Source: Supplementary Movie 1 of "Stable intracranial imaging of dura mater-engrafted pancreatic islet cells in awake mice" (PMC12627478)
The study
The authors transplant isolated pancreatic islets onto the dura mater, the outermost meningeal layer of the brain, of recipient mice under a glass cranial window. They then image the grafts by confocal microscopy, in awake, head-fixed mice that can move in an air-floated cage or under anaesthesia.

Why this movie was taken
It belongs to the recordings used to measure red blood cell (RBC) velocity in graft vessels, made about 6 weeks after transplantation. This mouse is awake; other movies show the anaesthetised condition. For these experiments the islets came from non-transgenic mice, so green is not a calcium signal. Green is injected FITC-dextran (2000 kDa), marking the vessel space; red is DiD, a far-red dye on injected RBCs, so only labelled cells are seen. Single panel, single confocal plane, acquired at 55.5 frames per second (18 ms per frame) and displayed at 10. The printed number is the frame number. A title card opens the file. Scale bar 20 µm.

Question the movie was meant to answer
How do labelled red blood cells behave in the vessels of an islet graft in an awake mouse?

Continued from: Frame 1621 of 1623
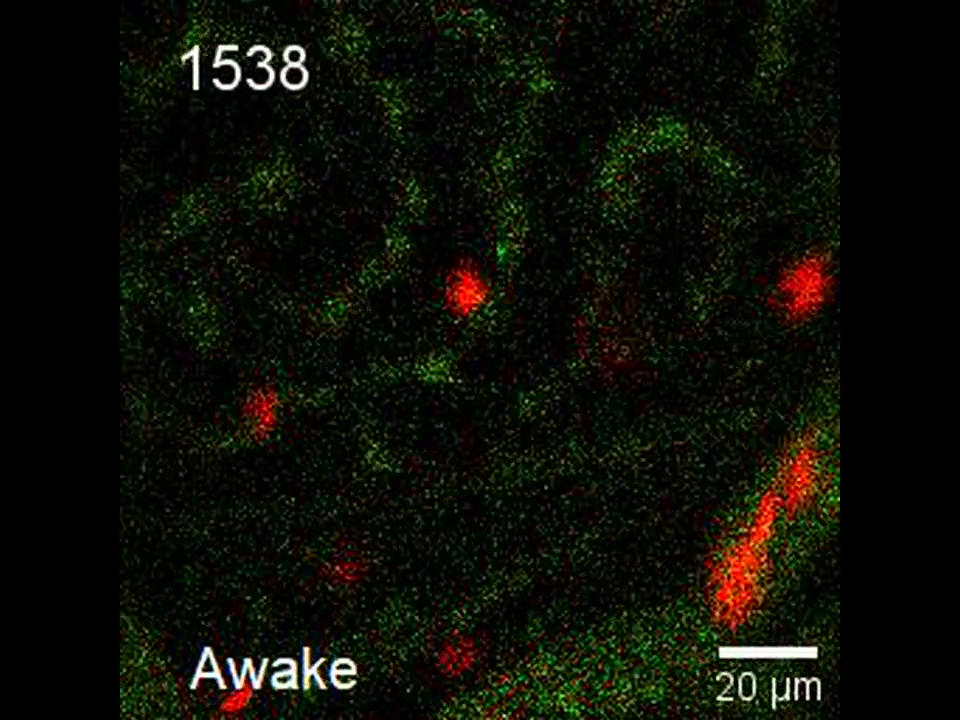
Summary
The islet graft is supplied with blood through a three-dimensional network of winding capillaries, whose lumens FITC-dextran outlines, about 5–8 µm wide. Backscatter in the companion recording of this field shows that the broad vessel (about 19 µm or more), a narrow vessel beside it and the faint DiD-positive body lie outside the islet's rim, in the dura. In other work, islet capillaries bring glucose and oxygen to endocrine cells and carry hormone away; this movie tests only the traffic, not that exchange. From the first images to the end at about 28 s, DiD-labelled red cells keep arriving, crossing and leaving. In the small vessels they travel mostly one at a time and always the same way. In the broad vessel labelled cells come in runs, sometimes abreast, probably because few cells carry the dye. One cell in a capillary beside a winding loop lodged for about 1.7 s, moved, paused again for nearly 0.3 s and left about 2.3 s after it arrived. Vessel layout and calibre did not visibly change.

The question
Largely answered for the small vessels. Cells followed over 54 ms steps give each route a stable direction and a typical speed: the arch from inner to outer limb, about 0.8 mm/s; the capillary beneath it toward the arch's outer shoulder, 0.4; the winding loop toward the central capillary, 0.4; the central capillary away from the rim, 0.3; the straight vessel along the rim away from the broad vessel, 0.7; the narrow dural vessel toward the broad vessel, 0.4. Matches in the opposite direction are few. One capillary entering the winding-loop region from the graft's edge is slower, near 0.1 mm/s. The broad vessel exchanges its labelled cells within 54 ms. A weak displacement signal suggests about 1.6 mm/s, from its end nearer the arch toward the faint body, but this is tentative because only every third acquired image was followed. This movie alone cannot show an effect of wakefulness.

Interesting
1. A red cell stalled and was released (frames 637–763). It was present in every stored image, whereas other cells cleared that capillary in one to four, and no comparable stall was found in the other capillaries. Neighbouring routes kept flowing. High confidence in the stall, low in its cause: a leukocyte, a tight turn or low local pressure. Test: label leukocytes, and compare stall frequency under anaesthesia.

2. The faint DiD-positive body persists throughout. It held still for about 2.5 s, crept about 5 µm over roughly 7 s (frames 230–630), then stayed within about 2 µm. That creep, near 40 µm/min, is faster than the roughly 10 µm/min reported for patrolling monocytes (PMC8485030), so a resident macrophage is not the obvious reading; a trapped red cell edging forward also fits. Identity is open. Test: a macrophage reporter with z-stacks over minutes.

3. Red cells cross regions where dextran looks weak in single images (frames 129 and 541). Time-averaging reveals continuous lumens there, carrying fast rim flow and slower flow beneath the arch in nearly opposite directions. High confidence in the lumens. Which vessels feed and which drain the graft is unknown. Test: endothelial labelling and z-stacks, following connections to dural arterioles and venules.

